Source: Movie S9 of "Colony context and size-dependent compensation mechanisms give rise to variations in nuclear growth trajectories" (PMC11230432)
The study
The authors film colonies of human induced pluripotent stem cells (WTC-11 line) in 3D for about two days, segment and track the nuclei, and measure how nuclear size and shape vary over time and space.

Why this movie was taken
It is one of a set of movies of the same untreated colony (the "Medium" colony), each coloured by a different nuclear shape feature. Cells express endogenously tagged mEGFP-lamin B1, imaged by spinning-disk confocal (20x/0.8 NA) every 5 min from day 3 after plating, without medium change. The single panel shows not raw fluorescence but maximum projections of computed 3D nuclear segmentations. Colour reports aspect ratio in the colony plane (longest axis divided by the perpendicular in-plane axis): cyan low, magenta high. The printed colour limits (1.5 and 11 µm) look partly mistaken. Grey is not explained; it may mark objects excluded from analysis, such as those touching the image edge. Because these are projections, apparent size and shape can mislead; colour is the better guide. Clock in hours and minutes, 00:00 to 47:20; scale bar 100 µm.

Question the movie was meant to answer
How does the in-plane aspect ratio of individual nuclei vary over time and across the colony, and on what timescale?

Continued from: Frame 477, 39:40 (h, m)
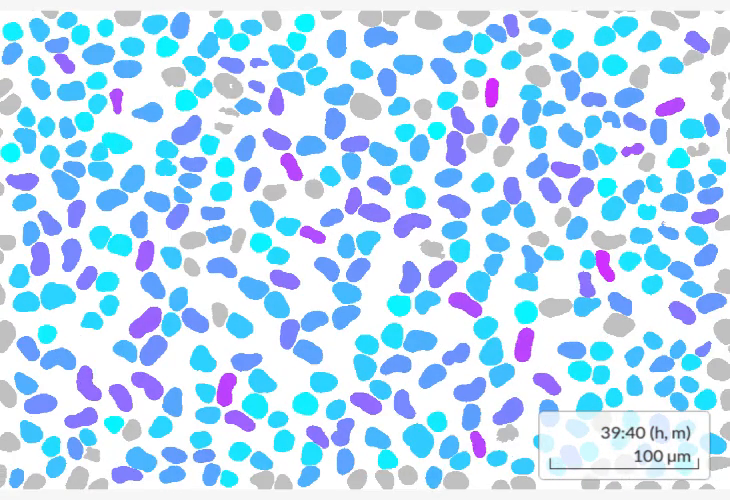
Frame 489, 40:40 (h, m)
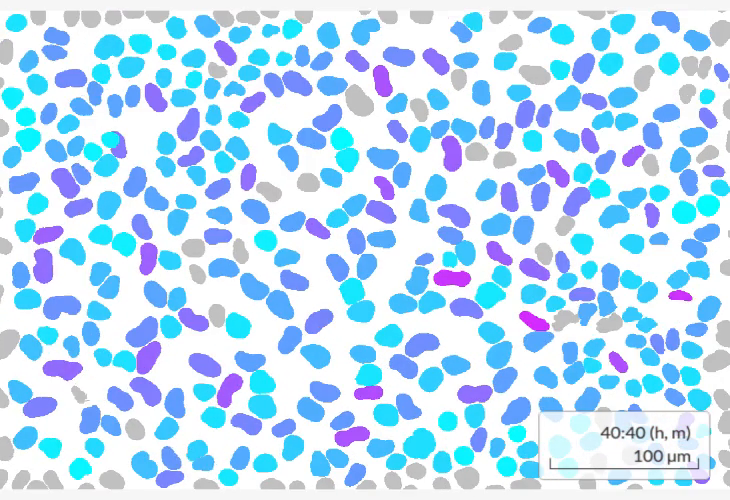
Two nuclei in the lower right, smooth and unmeasured for most of the hour, both collapse between 40:30 and 40:40. They are the pair that formed where the very large cell divided, still present since 35:15. In lamin B1 fluorescence their envelopes crumple into bright fragments, without the diffuse halo and dark centre of mitosis, so both daughters are probably dying together. A near-round nucleus beside one of them appears to become a strong bar in the same ten minutes, pointing toward it; in other epithelia neighbours close around and expel dying cells, which could pull on it.

Just above, two small bodies fill a gap at 39:50 and are near-round nuclei by 40:00, probably daughters. A bordering bar, strong at 39:50-40:00, eases by 40:10. Nearby, a curved, unmeasured nucleus fragments by 40:00 into bright lamin debris, probably another death, while a strong bar sits close by among parallel, milder neighbours; this stretching fades by 40:30.

The two bars I thought might reflect sustained forces at 39:40 ease within about half an hour, so those forces were temporary. A large nucleus in the left half peaks at 40:00 and relaxes by 40:40 without an obvious division beside it, whereas the lower-left bar persists all hour.

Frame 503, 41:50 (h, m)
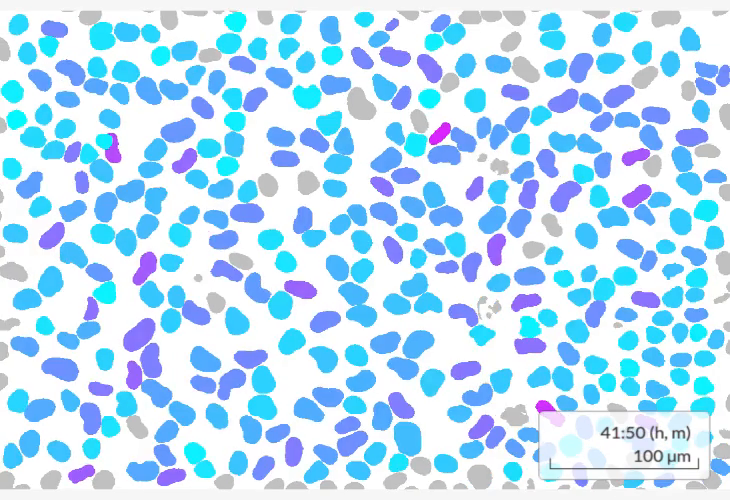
The strain beside the two collapsing lower-right nuclei appears brief and shifts between neighbours. Their remnants shrink to small pieces by 40:50 and are mostly gone from the outlines by 41:05, while lamin B1 fluorescence still shows bright debris, fitting cell death and clearance. The adjacent strong bar probably relaxes to modest elongation by then. Another nucleus bordering this area is strongly elongated at 41:05-41:15 and milder by 41:25, and nearby nuclei close over the gap. They are tightly packed yet mostly near round, again showing that crowding alone does not elongate nuclei.

A strongly stretched nucleus can also enter mitosis. Right of centre, a full-sized bar lying against a recently formed daughter stays strong until 41:15, rounds up by 41:20, is ragged at 41:25 and then leaves a gap holding a mitotic halo. Its rounding just before envelope breakdown fits the release of flattening as the cell itself rounds. Farther up, one of two smooth, unmeasured nuclei turns ragged by 41:25, and a strong bar stands near that spot at 41:40-41:50. In the left half, a large nucleus peaks near 41:25 and eases by 41:50 without an obvious adjacent division.

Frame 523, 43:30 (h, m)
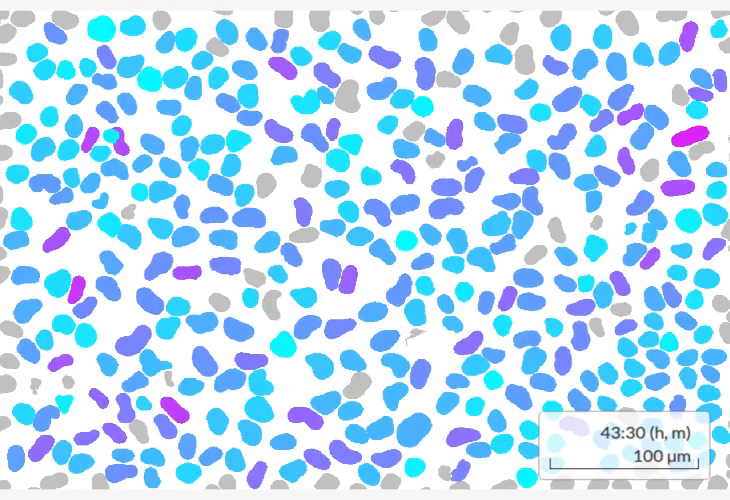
Nuclei here stretch both quickly and slowly, and proximity to a division only partly explains it. In the right half, a ragged nucleus fragments and vanishes after 42:05, fitting mitotic envelope breakdown. Close by, a short chain of three full-sized nuclei becomes strongly elongated by 42:25-42:40, then eases by 43:15. A bent nucleus beside the chain turns ragged at 43:15 and is gone by 43:30, yet its chain neighbour keeps relaxing, so mitotic rounding does not squeeze every neighbour.

Farther out, another nucleus goes unmeasured at 42:40 and vanishes by 43:15; small bodies lie nearby at 43:30, probably newborn nuclei. An adjacent bar, strong at 42:40-42:55, eases by then.

Toward the right edge, two full-sized nuclei lengthen, unevenly, for about an hour or more into strong bars, consistent with sustained pulling or squeezing. Near the centre, two bars briefly stand at right angles at 42:55, again favouring local forces over a shared pull.

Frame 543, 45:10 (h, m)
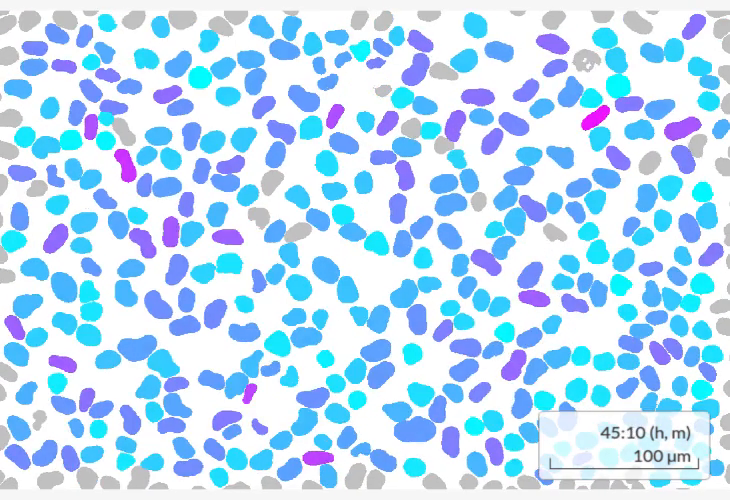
Clustered probable divisions in the lower centre again stretch several neighbours together, and the squeeze eases as daughter nuclei reform. A large unmeasured nucleus there turns ragged by 44:05 and vanishes by 44:20, fitting envelope breakdown. Strong bars then border the widened gap; one eases by 44:35, others after 44:35. Small bodies fill the area at 44:55 and small nuclei by 45:10, one still a strong bar, so newborn shape varies.

Near the upper centre, a curved nucleus is in fragments by 44:35, when a full-sized nucleus below it becomes a strong bar that eases by 45:10. Two end-to-end bars to the lower right also relax as an unmeasured neighbour vanishes after 44:55; losing its outline alone would not explain that, but shifting contacts might. An unusually large, smooth, unmeasured nucleus also disappears by 45:10, probably entering mitosis.

The slowly lengthened nuclei at the right edge ease soon after 43:30, so that deforming force was not lasting. Most nuclei remain near round, without common alignment.

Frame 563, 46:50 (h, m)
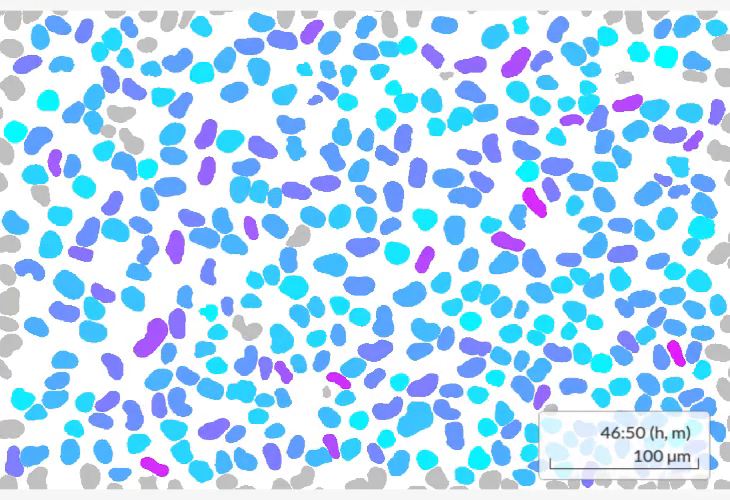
Two neighbouring nuclei in the left half probably enter mitosis in quick succession, without a clear squeeze of the cells around them. One, bent at 46:00, is hooked and unmeasured by 46:15 and gone by 46:35; the next, indented at 46:15, turns ragged by 46:35 and vanishes by 46:50, as expected if their envelopes break down. Two strong bars just above already ease between 46:00 and 46:15, so mitosis does not always raise local strain; forces from other contacts can dominate.

Below, a long, bean-shaped nucleus stretches progressively. The large nucleus touching it goes unmeasured at 45:45 and vanishes by 46:00; small nuclei, probably daughters, lie near it by 46:35, yet it is still elongated at 46:50. A squeeze may thus outlast division, or other forces persist.

A waisted bar higher up stays strong for about half an hour, then eases by 46:15 beside a smooth, unmeasured nucleus that remains whole. Most nuclei remain near round and unaligned.

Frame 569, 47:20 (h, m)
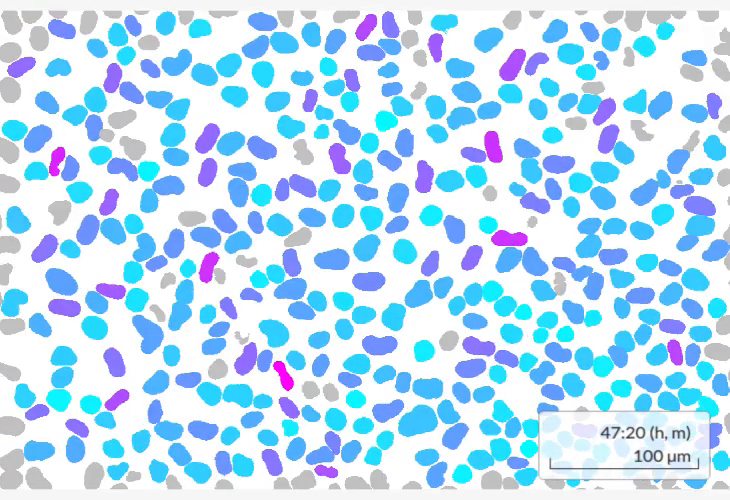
Probable divisions in the left half both stretch and spare their neighbours. A curved nucleus near the lower left turns ragged and unmeasured at 47:00 and is gone by 47:05, fitting envelope breakdown; the nucleus beside it is a strong bar from 46:55 and stays elongated. Another curved nucleus nearby follows at 47:15-47:20, without strongly stretching its neighbour.

Stretching can also grow as daughters form. Small bodies, probably newborn nuclei, fill a gap higher up from 46:55, and the waisted nucleus alongside becomes a strong bar by 47:05. Below, an existing bar becomes most elongated as two small bodies appear beside it at 47:10. Pressure from separating, respreading daughters would fit both.

The bean-shaped nucleus relaxes within about 15 minutes, so the force on it was temporary. At the movie's end the typical nucleus is mildly elongated, with a median aspect ratio near 1.4 against 1.2 at the start; a third exceed about 1.6. The densest corner, where the height map shows the tallest nuclei, stays rounder than the flatter rest. Strong elongation mostly lasts minutes to about an hour, without common alignment, and so is set by local contacts rather than a colony-wide pull, on top of this slow population shift.

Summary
The stem cells form an epithelial sheet in which each nucleus resists deformation through its lamina and chromatin while the cytoskeleton and neighbouring cells push and pull on it. At 00:00 most nuclei are close to round. The cells divide in partly synchronised bursts, strongest at 03:00-06:00 and 18:00-21:00, when nuclei multiply, shrink and crowd. Between and after the bursts the colony spreads: it widens fastest at 12:00-18:00 and fills its indentations by 29:00, after which it covers almost the whole field and nuclei within it thin out. Moderate elongation hovers around a tenth of nuclei for the first day, with a passing rise at 06:00, climbs from about 27:00 and reaches a third by 39:40, when bent and indented nuclei are also more frequent. Strong bars become several times commoner too, but stay scattered, point in many directions and keep turning over. Most bars are too large to be newborn: daughters are compact within 10-15 minutes of reforming their envelopes. Full-sized nuclei stretch and round again within tens of minutes, some while a neighbour divides, others without an obvious division; some neighbours of dividing cells do not stretch.

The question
Answered for most cells. Tracked nuclei lose half the correlation of their aspect ratio in about 15-25 minutes, and an episode of strong elongation typically lasts 15-25 minutes; about 3% or fewer exceed two hours. Elongation is therefore mostly a passing state of a cell, on a timescale of minutes to about an hour. A slower shift is superimposed: median aspect ratio rises from about 1.2 to 1.4, mostly after about 27:00. Across the colony, strong elongation is patchy, with no lasting centre-to-edge pattern or common direction, although the dense, tall lower-right corner stays rounder at the end. Tracks were linked automatically from the projections, so swapped identities, tilt and unmeasured nuclei limit these numbers.

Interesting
1. Neighbours of dividing cells stretch briefly. Across about 250 probable divisions in the first 25 hours, strongly stretched neighbours rise from about 1.5% to 6% some 30 minutes after the mother's outline is lost and return to baseline within 60-75 minutes, while neighbours of non-dividing nuclei do not change; later the effect is weaker. The peak comes near the time daughters separate and reform. Confined mitotic cells are known to generate outward pressure (PMC4696517). Fairly sure of the coincidence, less sure of the cause, and most stretching has other sources. Test: weaken rounding with a ROCK inhibitor and measure neighbours' 3D shape.

2. Elongated, bent and indented nuclei become commoner late (39:40, 47:20), as nuclei in the height map of the same colony become much flatter. Flattened nuclei may be easier to deform, and pluripotent nuclei are reported to lack A-type lamins (PMC3344930); ageing medium or colony maturation could also contribute. Within single frames, height and elongation correlate only weakly. Sure of the trend, unsure of the cause. Test: refresh the medium midway and compare colonies of different ages at matched density and height.

3. One very large nucleus enters mitosis at 33:50 and takes about 85 minutes to yield two daughters, roughly twice the usual interval. Both stay unmeasured, and at 40:40 both collapse into bright lamin fragments without a mitotic halo, so they probably die together. It could have been polyploid. The sequence is clear; DNA content and the reason for death are guesses. Test: DNA dye, chromosome counts and a caspase reporter.

